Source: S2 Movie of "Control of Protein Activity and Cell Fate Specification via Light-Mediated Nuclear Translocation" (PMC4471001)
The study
The authors engineer a single-component, genetically encoded protein switch from the blue-light-sensitive AsLOV2 domain of oat phototropin 1. A nuclear localization signal is built into the end of the domain, and a constitutive nuclear export signal is added. They test the switch in cultured mammalian cells, yeast and C. elegans.

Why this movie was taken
It is part of the live-cell testing of one version, LANS4 (export signal from Smad4), in several mammalian cell lines. Here the cells are Cos7, transfected with mCherry::LANS4. The single greyscale panel should be the mCherry channel, so brightness reports where the fusion protein is and how much is there. Epifluorescence, 40x oil objective. Intermittent blue light is given during part of the recording and, according to the caption, is marked by the label "ON". The clock is min:sec and runs from 00:00 to 60:00 over 181 frames, which works out to about 20 s per frame. Scale bar 25 µm.

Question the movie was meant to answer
Does the distribution of the mCherry-tagged protein within the cells depend on blue light, and if so, where does it change and on what time scale?

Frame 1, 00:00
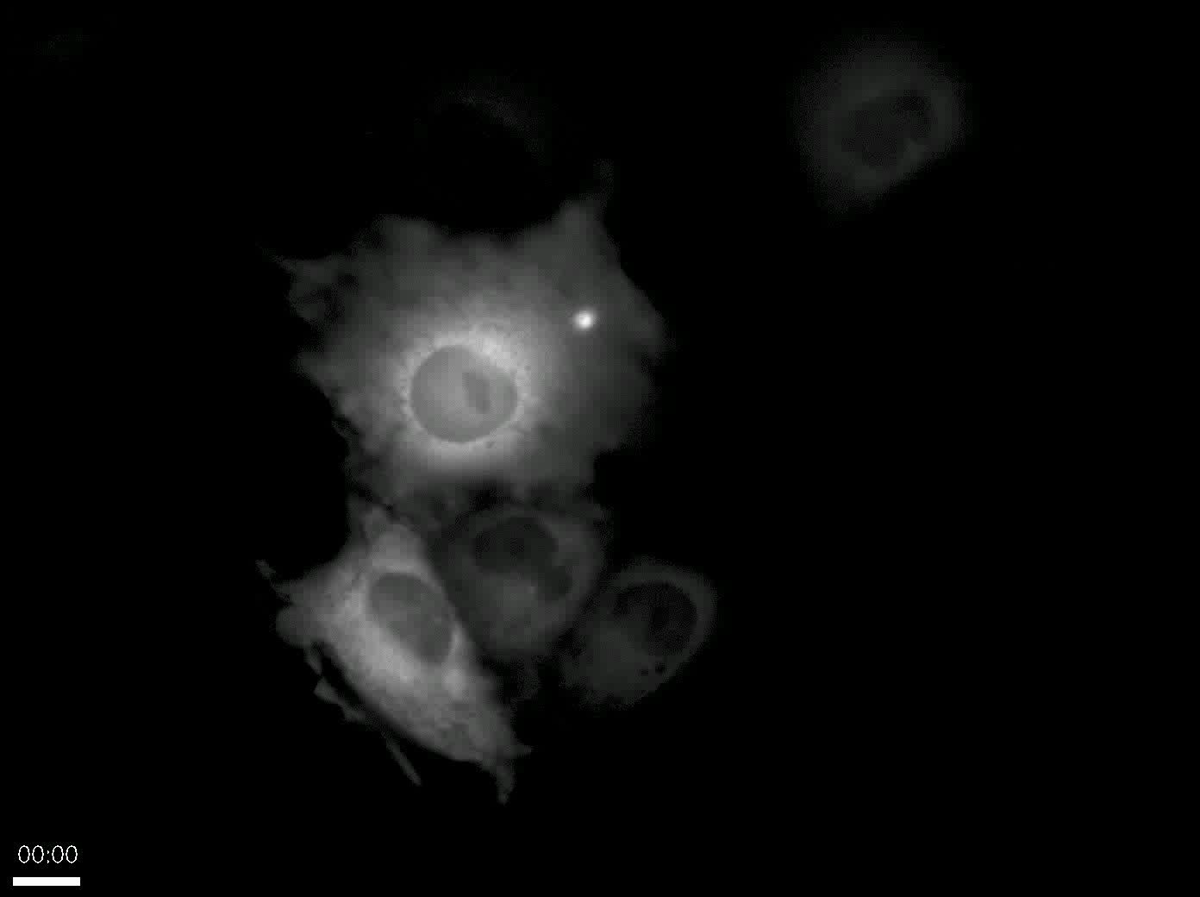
These Cos7 cells hold mCherry::LANS4 mostly in the cytoplasm, as expected if nuclear export is outrunning import before illumination. Two opposing signals set the fusion protein's position. The Smad4 export signal is always available to the exportin CRM1, while the import signal lies in the C-terminal Jα helix of AsLOV2. Known LOV2 chemistry says that in the dark this helix packs against the core, hiding the import signal from importins. Blue light bonds the flavin to a cysteine, the helix unfolds and the import signal is exposed; in darkness the bond decays and the helix refolds. The experiment asks whether light can tip this balance toward the nucleus, and whether darkness restores it.

No "ON" label is shown, and in every clearly visible cell the nucleus is dimmer than the cytoplasm around it. The large central cell and its elongated neighbour express the most protein and still have appreciable nuclear signal; their nuclei may contain some fusion protein, but epifluorescence also adds light from cytoplasm above and below. A darker patch inside the central nucleus is probably a nucleolus that excludes the protein. That cell's perinuclear brightness partly reflects its thickness there, and its single bright spot may be aggregated protein. One frame cannot show how fast the protein shuttles.

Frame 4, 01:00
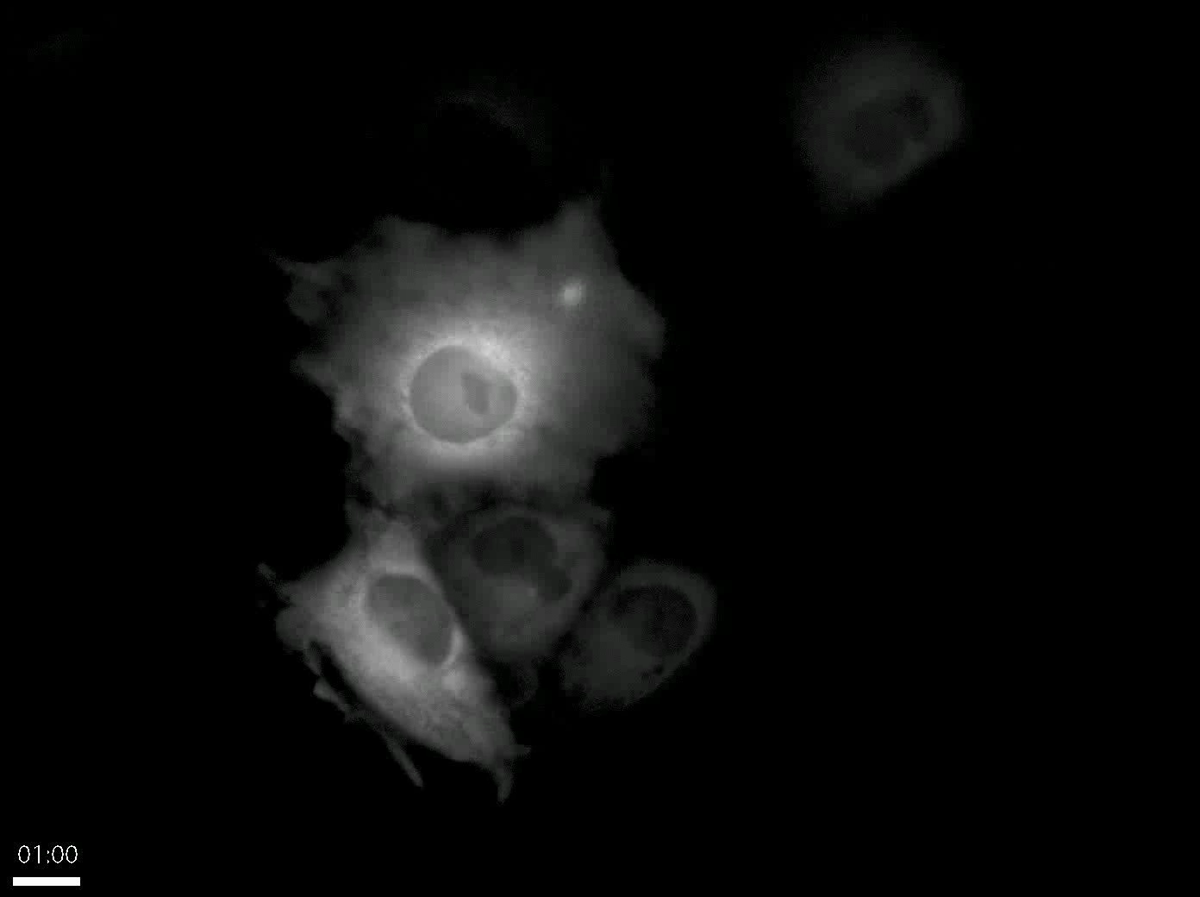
The nuclear and cytoplasmic pools of mCherry::LANS4 hold steady through this first minute, with no "ON" label. In each clearly visible cell the nucleus stays dimmer than the surrounding cytoplasm, with no visible trend. This fits a dark steady state in which individual molecules may still shuttle while import and export cancel out. It also suggests that imaging itself is not tripping the switch, as expected because LOV2 absorbs blue light and hardly any of the longer wavelengths that excite mCherry. This stretch is the baseline for judging any light response.

The bright spot over the central cell is probably not part of the cell's transport machinery. It jumps about 10 µm between 00:20 and 00:40, and by 01:00 it is dim and diffuse although the nucleus beside it stays sharp, so it has left the focal plane. A motor-carried vesicle could move at that speed, roughly 0.5 µm/s, but leaving focus over a thin, spread part of the cell suits a loose fluorescent particle above it better. It says little about where the switch is.

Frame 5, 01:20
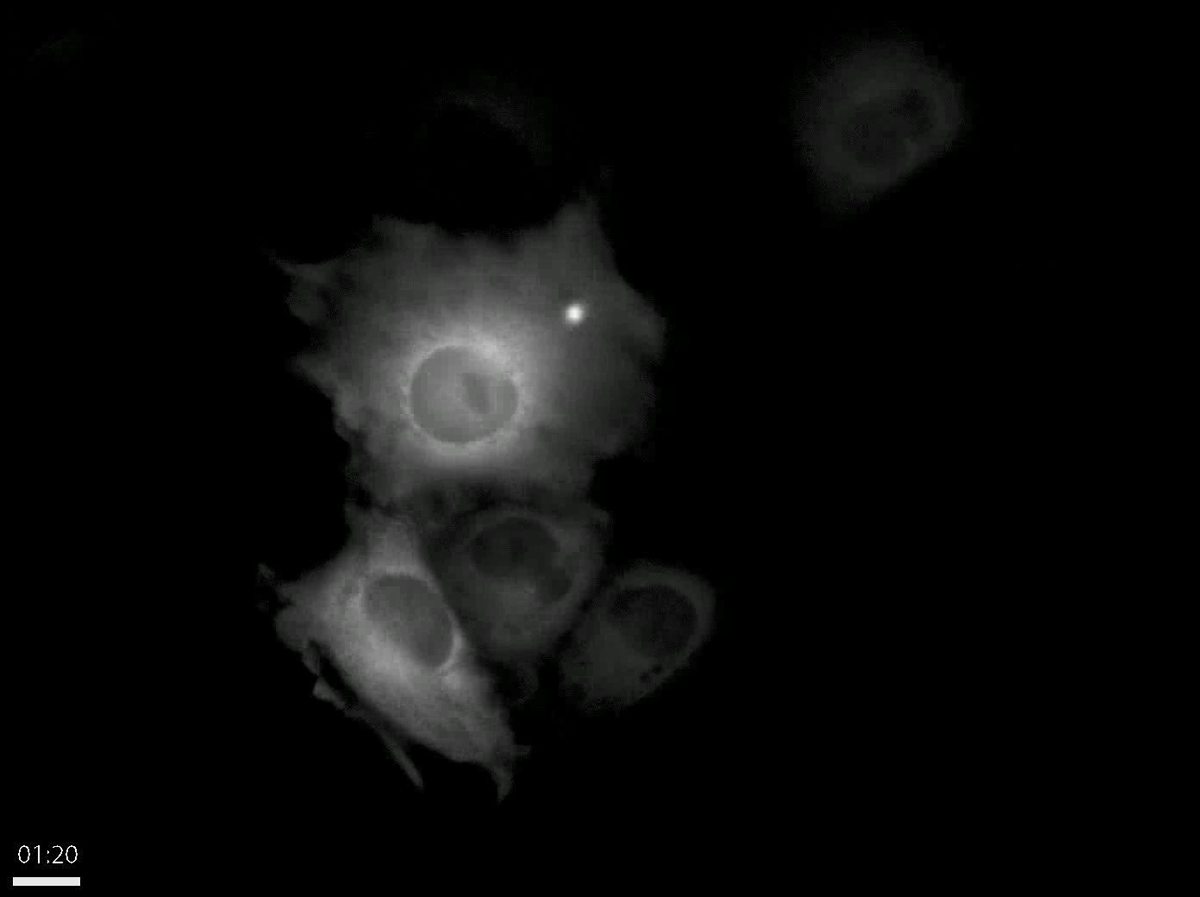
The balance of mCherry::LANS4 across the nuclear envelope has not shifted, and no "ON" label has appeared. The central cell looks dimmer, but its nucleus and its perinuclear cytoplasm lose the same share, about a tenth, so their ratio is unchanged. Transport would move the two compartments in opposite directions. The elongated neighbour's nucleus and cytoplasm also dim together by about the same share, so a brief drop in excitation explains this better than any change in the cells. The nuclei remain darker than the surrounding cytoplasm, consistent with the import signal still being caged and export dominating.

The bright spot is sharp again and has moved about 7 µm, mostly sideways relative to the nucleus. Its wandering in and out of focus while the cell stays sharp, and its apparent width of several micrometres, fit a loose fluorescent particle or cell fragment above the cell.

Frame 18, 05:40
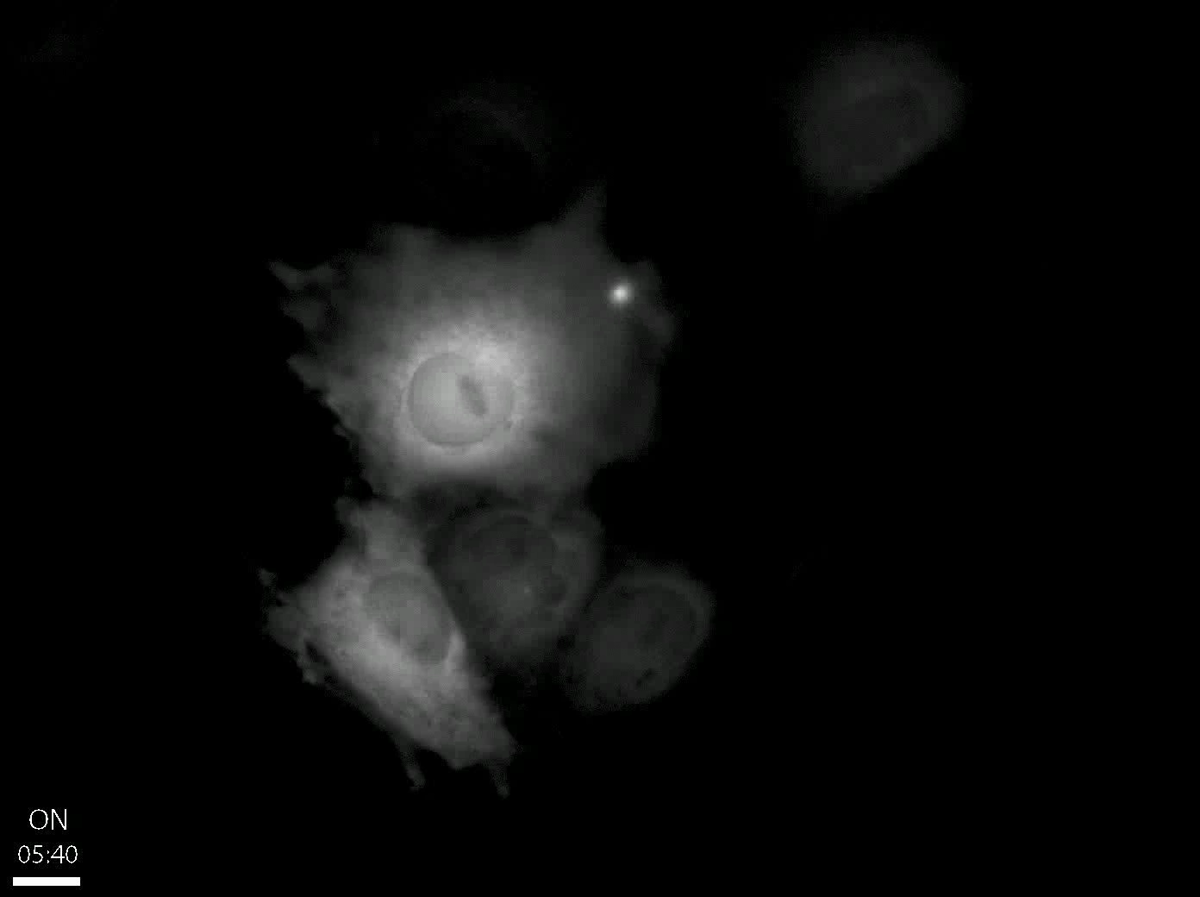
Blue light now appears to be tipping mCherry::LANS4 from net export toward net nuclear import. The nuclei stay clearly dimmer than the cytoplasm through 04:20. "ON" is present by 05:00, when the nuclear deficit has begun to shrink, and by 05:40 it has narrowed sharply in all the clearly visible cells. The elongated cell's nucleus now nearly blends into its cytoplasm, and the distant cell's is hard to pick out.

Refocusing alone is an unlikely cause: the central nucleus brightens while its edge stays sharp and its probable nucleolus stays dark, so the gain is mainly in the nucleoplasm, not from light above or below.

Known LOV2 photochemistry exposes the Jα import signal in well under a second, so this roughly minute-scale change probably reflects importin-driven transport through nuclear pores, with CRM1 still exporting. The nuclei have not overtaken the perinuclear cytoplasm, so the new balance is probably not yet reached.

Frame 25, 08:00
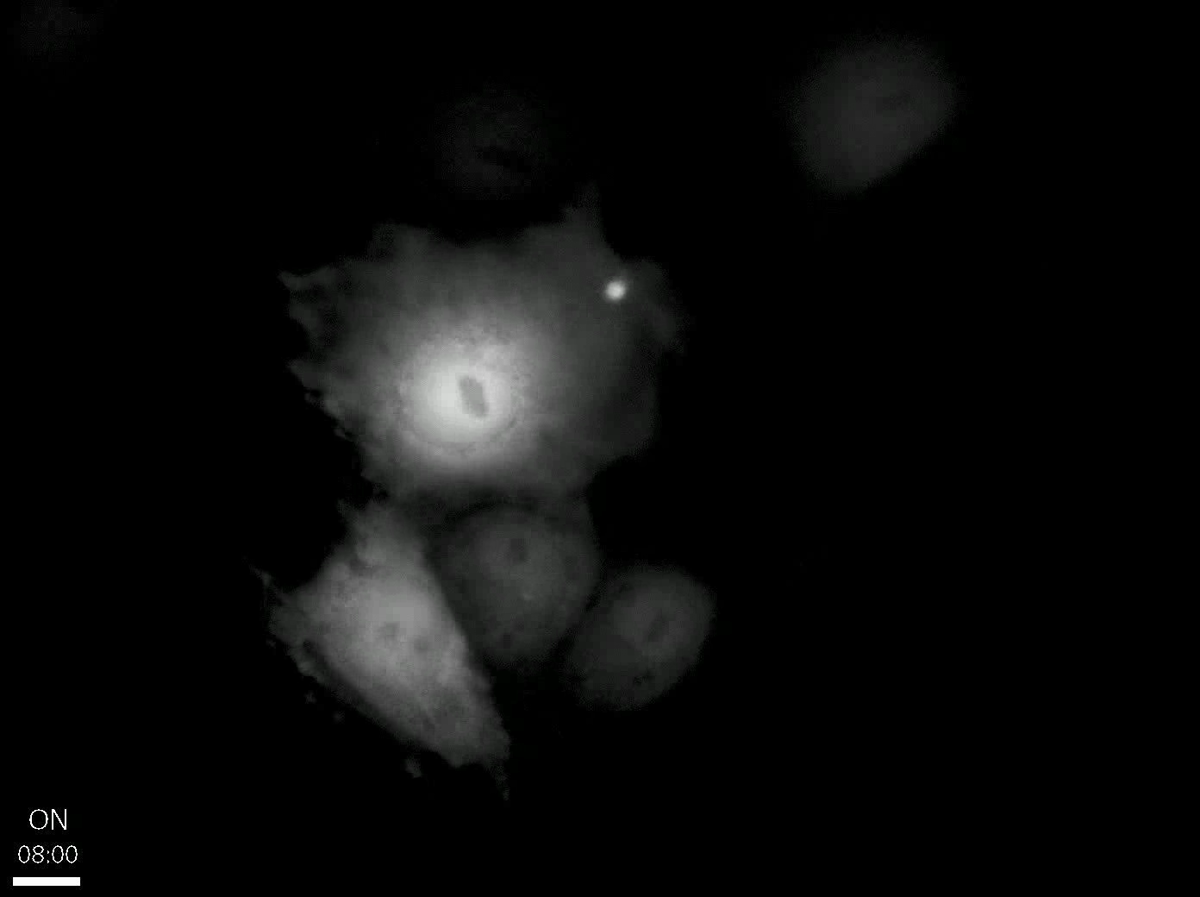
Net import continues under blue light, and mCherry::LANS4 has now crossed from nuclear deficit to nuclear excess in all four of the nearer cells. The central nucleoplasm matches its brightest perinuclear cytoplasm at about 06:40 and is clearly brighter by 08:00, while its outer cytoplasm dims slightly. The two dimmer cells and the elongated cell pass balance at about the same time, and by 08:00 their nuclei are roughly a quarter to a half brighter than the cytoplasm just outside. Nuclei gain while cytoplasm loses, which points to existing protein moving in through the pores, since new synthesis would not deplete the cytoplasm.

Dark spots now stand out inside these nuclei. They are probably nucleoli, which exclude the fusion protein and show up as the surrounding nucleoplasm fills. The elongated cell's nuclear outline is hard to see even so, probably because bright, thick cytoplasm lies around and over its nucleus.

The nuclei are still brightening and plenty of protein remains cytoplasmic, so the new balance is probably not yet reached; intermittent light and continuing CRM1 export would both be expected to keep import incomplete.

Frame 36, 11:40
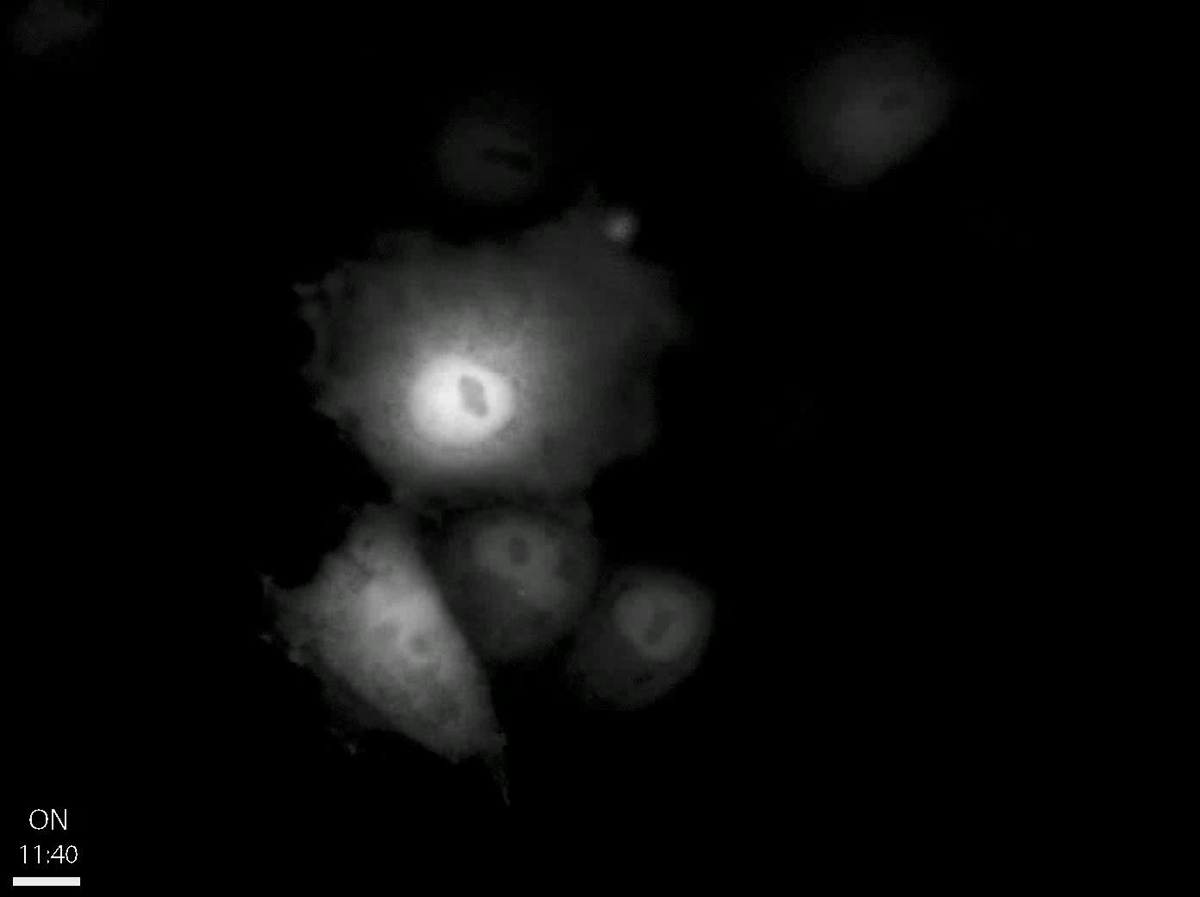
Net import under blue light brings the nuclei of all the measured cells to a common turning point: they gain mCherry::LANS4 until about 10:00, then stop brightening together. The two dimmer cells' nuclei stand out by 10:00 as bright, bounded areas, and the central nucleus gains further contrast. The elongated cell keeps pace: its nucleus is also at its brightest by about 10:00-11:00, roughly twice its dark level, although surrounding cytoplasm blurs its edge and only the part away from its nucleoli is obvious. The very faint cell beside the central one now shows a bright nucleus around a dark nucleolus, so weak expressers respond too.

The nucleoli stay dark, so the imported protein remains in the nucleoplasm. The cytoplasm goes on dimming to 11:40 in every cell after the nuclei level off. Export may be catching up with import as the nuclear pools grow, but since nuclei of very different brightness level off together, something shared, such as the light pulses or the display, may contribute. The nuclear-to-cytoplasmic ratio is still rising, so a plateau is not yet established.

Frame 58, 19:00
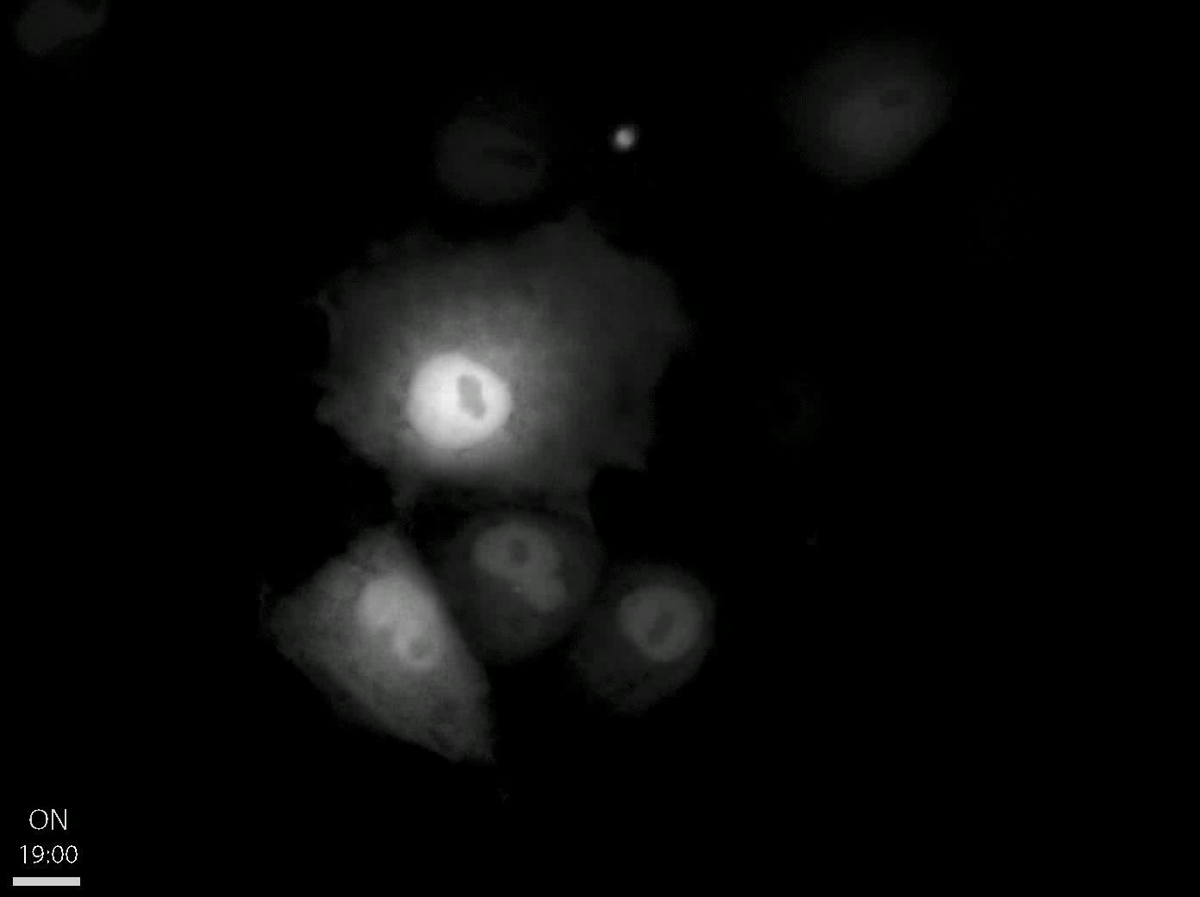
The cells are now approaching their light-driven balance, and further nuclear excess comes from the cytoplasm fading rather than from nuclei filling. From 11:40 to 19:00 nuclear brightness stays level in the central cell and the two dimmer cells and falls slightly in the elongated cell, while cytoplasm in all four loses roughly 10-15%. That loss makes the elongated cell's nucleus emerge at about 14:00-15:20 as a bright, bounded area; its import was already done, and what changed is the bright cytoplasm that had hidden its edge.

Uniform bleaching alone would dim both compartments in the same proportion, so it cannot explain the changing ratio. Slow net import offset by mild bleaching, or some thinning of the cytoplasm, could. Import and export are probably near a new steady state, about 14 minutes into illumination. Cytoplasmic protein remains in every cell, as expected if CRM1 export continues and light is intermittent.

The bright spot has drifted clear of the central cell, confirming that it is not inside it.

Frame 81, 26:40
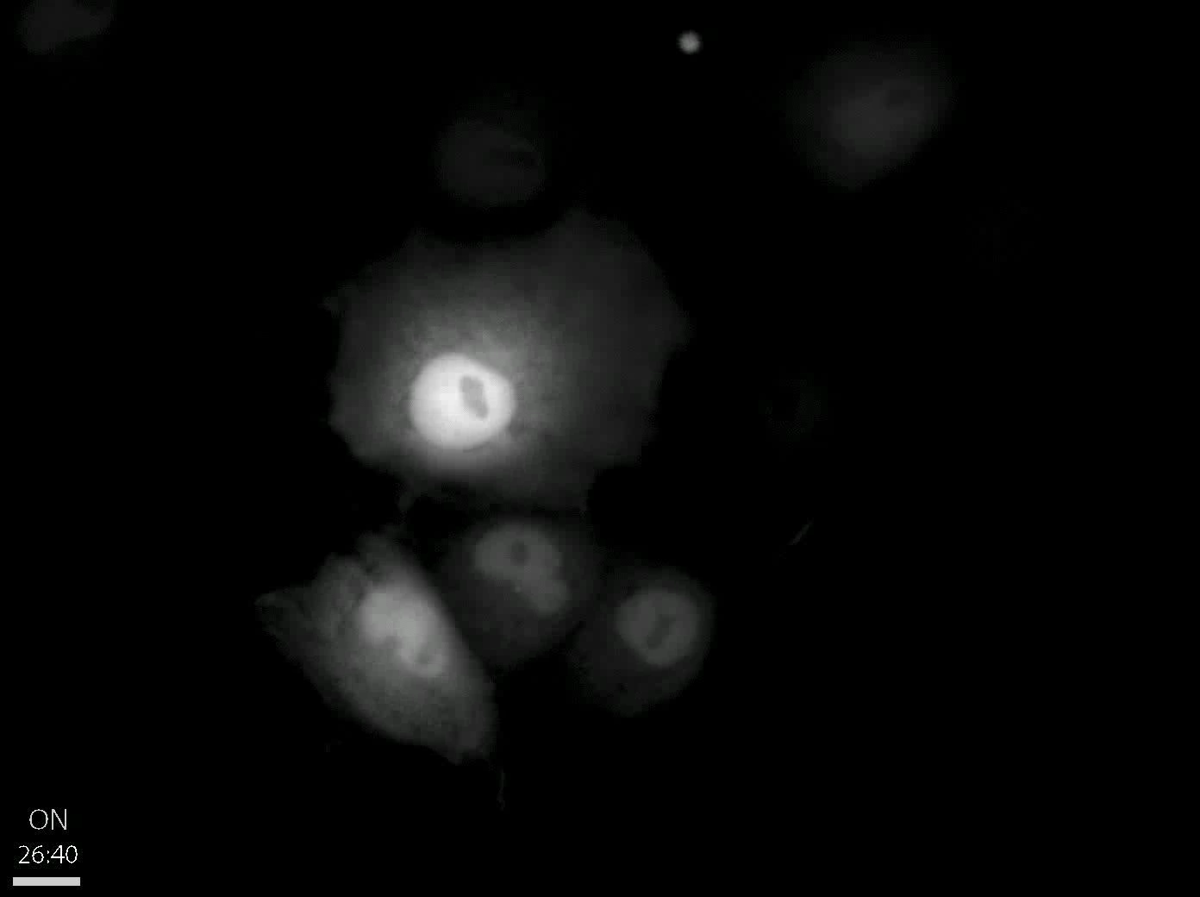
The cells now seem to be holding a light-driven steady state: "ON" persists, yet over nearly eight minutes mCherry::LANS4 makes no further large shift between compartments. The nuclei of the central cell and the two dimmer cells keep their brightness, and their cytoplasm changes little. The elongated cell fades slightly in both compartments, a little more in the cytoplasm. Nuclear-to-cytoplasmic ratios therefore creep up by only a few per cent, alike in all four cells.

A steady distribution does not mean transport has stopped. Importins probably keep carrying in lit-state molecules while CRM1 returns others at a matching rate, which would explain the cytoplasmic protein that remains in every cell. The nucleoli stay dark.

The central cell also draws in parts of its margin slightly and loses some fine edge projections, while its nucleus keeps its shape. This is probably ordinary edge remodelling, though mild light stress cannot be excluded.

